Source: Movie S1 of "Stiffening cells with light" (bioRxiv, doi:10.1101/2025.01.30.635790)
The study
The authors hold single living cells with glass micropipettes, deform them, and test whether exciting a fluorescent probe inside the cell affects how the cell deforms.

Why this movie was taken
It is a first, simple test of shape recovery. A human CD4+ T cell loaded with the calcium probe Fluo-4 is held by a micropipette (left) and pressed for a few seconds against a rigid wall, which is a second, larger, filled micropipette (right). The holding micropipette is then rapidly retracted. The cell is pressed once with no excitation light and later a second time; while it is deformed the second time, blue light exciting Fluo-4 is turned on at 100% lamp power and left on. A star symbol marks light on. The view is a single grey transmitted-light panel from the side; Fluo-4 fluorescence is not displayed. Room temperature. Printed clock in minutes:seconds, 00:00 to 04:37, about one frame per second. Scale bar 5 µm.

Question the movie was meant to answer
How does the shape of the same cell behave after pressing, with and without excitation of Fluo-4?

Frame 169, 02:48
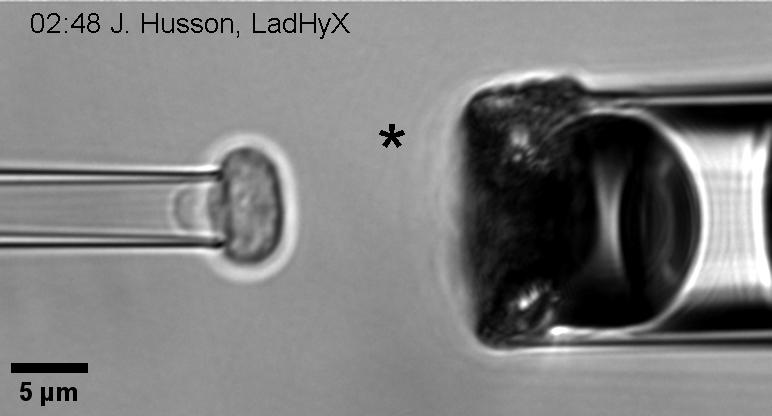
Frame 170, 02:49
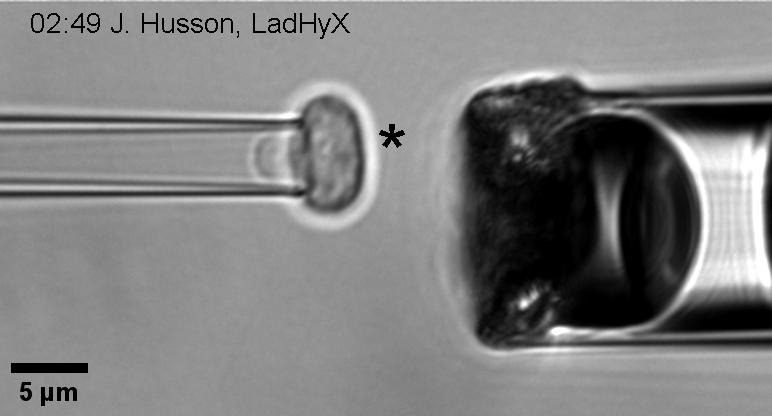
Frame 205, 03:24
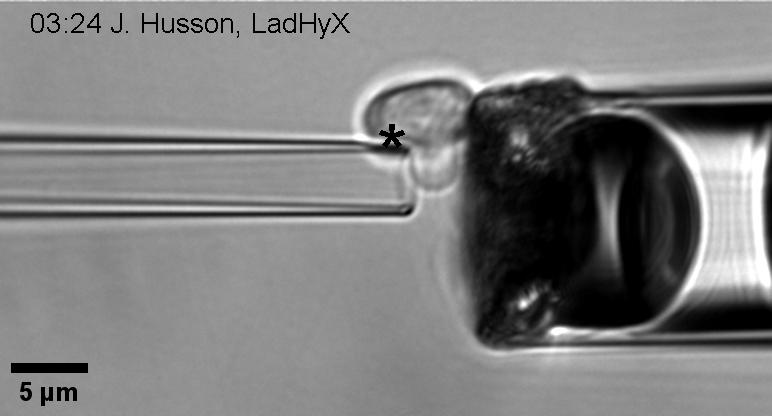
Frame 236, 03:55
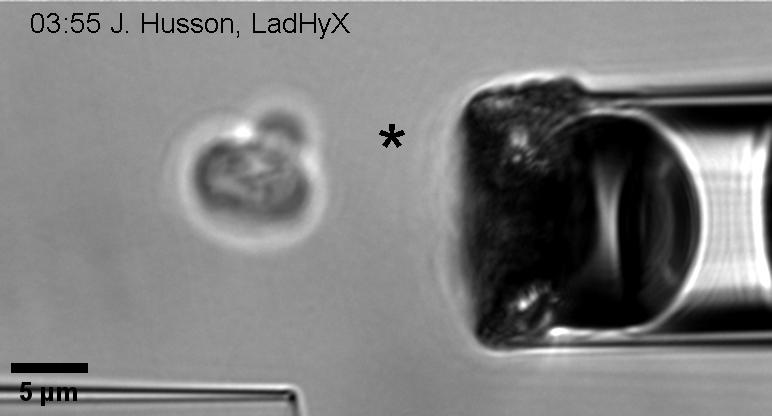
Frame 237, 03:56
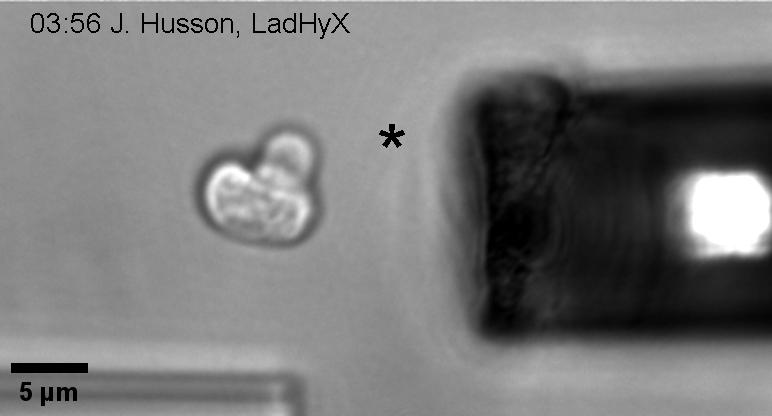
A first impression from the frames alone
The set tongue bends and returns to its moulded plug form: the press seems to have reset the elastic rest shape. Seen: around 03:02–03:07 the body turns while the tongue is caught in the bore, leaving it bent and skewed. By 03:10 it is a straight, round-tipped plug outside the bore, still so at 03:24, and it keeps its form when re-seated by 03:33. Inference: the arrested cell is a compliant elastic solid with memory of its imposed shape, not a brittle or highly viscous body. A tensed membrane dome could also spring back, and out-of-plane tilt could exaggerate the bend.

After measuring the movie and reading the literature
The cell's tongue mostly swings, not bends
When a light-hardened T cell was knocked sideways its tongue looked bent and then straight again, but redrawing the pictures in the cell's own frame shows that the tongue mainly swung round with the whole cell, so at most a small bend occurred and no elastic recoil can be read from it.

This concerns one cell in one movie, swung out and back once, with a brief third tilt out of focus. No unlit cell was handled in this way, so the part played by light cannot be tested here. The measurement is also weakest where the bend was reported, because rim and wall hide part of the tongue there.

After pressing under light, the Fluo-4-loaded T cell is a disc with a short tongue moulded by the pipette. Its edge catches on the wall, the disc tips over the pipette lip, the tongue is levered out and later re-seated. The first reader saw it bend, straighten and keep its form, and inferred an elastic solid with a new rest shape.

The manoeuvre and the preserved plug are real. A large bend is not. I registered the body alone and redrew each frame in the body's frame. The body turns by up to 98 degrees, and the tongue largely keeps its place on it. A tongue held in the bore would sit 26 to 75 degrees away; 0 of 7 swing frames show that. In six unobstructed frames the outline agrees within about 10 degrees. Planted bends of 20 and 45 degrees were detected in 8 of 8 trials, though only on unobstructed frames and with an offset of -8 to -15 degrees.

Some measurements go against strict rigidity. In frame 185 every part of the visible outline leans 6 to 9 degrees towards the bore, some 15 to 20 degrees from frames 184 and 190. In 186, 188, 212, 213 and 219 the two flanks of the tongue disagree by 15 to 30 degrees. Rim overlap could do this, but so could a slight real bend or splay. I put that at about one in five. What I keep is narrower: in this cell the motion is mainly a swing of the whole piece, with any bend no larger than about 20 degrees.

Without a clear bend there is no recoil to measure, so elastic, plastic and very viscous bodies are not separated. What remains, the retained shape, is the paper's own result: Fig. 1, section 2.1 and the Movie S1 legend. Plug persistence for about 20 s outside the bore is weak evidence alone: expelled naive T cells take 1-2 min to round up (PMC10225623), and one unlit S2 cell keeps a shortened tongue just after release. None of five other movies has the manoeuvre.

A calibrated sideways push on lit and unlit tongues, filmed faster and in three dimensions, would decide it. I score this low.

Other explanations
(1) Small real bend or splay at the neck, up to about 20 deg, on top of the swing: frame 185 has the right sign in every part, flanks differ in 5 frames; but 1 frame per second, partial outline and rim overlap. About 0.2.
(2) Large bend and recovery as first read: 0 of 7 swing frames. About 0.02.
(3) Tensed membrane dome springing back: no large bend to explain; could only act within rival 1. Untested.
(4) Out-of-plane tilt: possible (match falls to about 0.8), not measured, not needed for the main alignment.
(5) Plug persistence as ordinary slow relaxation: expelled naive T cells take 1-2 min to round up (PMC10225623), so about 20 s outside the bore does not prove a reset rest shape. Against it: the disc still matches its frame-169 shape at 0.99 in frame 220, 99 s after release from the wall, whereas unlit the far edge moved 21 px in 54 s (frames 28-82; lit 121-169: 2 px; the rim detector failed, so this assumes a still pipette).

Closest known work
Nearest: the source preprint (opened): same movie, same retained shape, without the tongue's motion. PMC10225623 (opened): T cells behave as viscous drops and expelled naive cells round up in 1-2 min; no light. PMC4611486 (not opened, abstract; cited in the preprint): illuminated adherent cells 'frozen' at much higher dose. Left as new: only that this one cell's tongue turns with its body, a minor illustration of the reported stiffening. Other searches gave nothing nearer.

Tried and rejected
Reading the bend by eye in the camera frame: the rim crosses the tongue. One template only: repeated with a second. Partial-outline fits in 121, 169 and 183: flanks lock on to pipette walls, not usable. Automatic disc thickness: rim detection failed (values jump between 81 and 292 px), only the far-edge position kept. Late rounding of the freed tongue: focus and orientation change. Other movies as bending controls: no such manoeuvre.

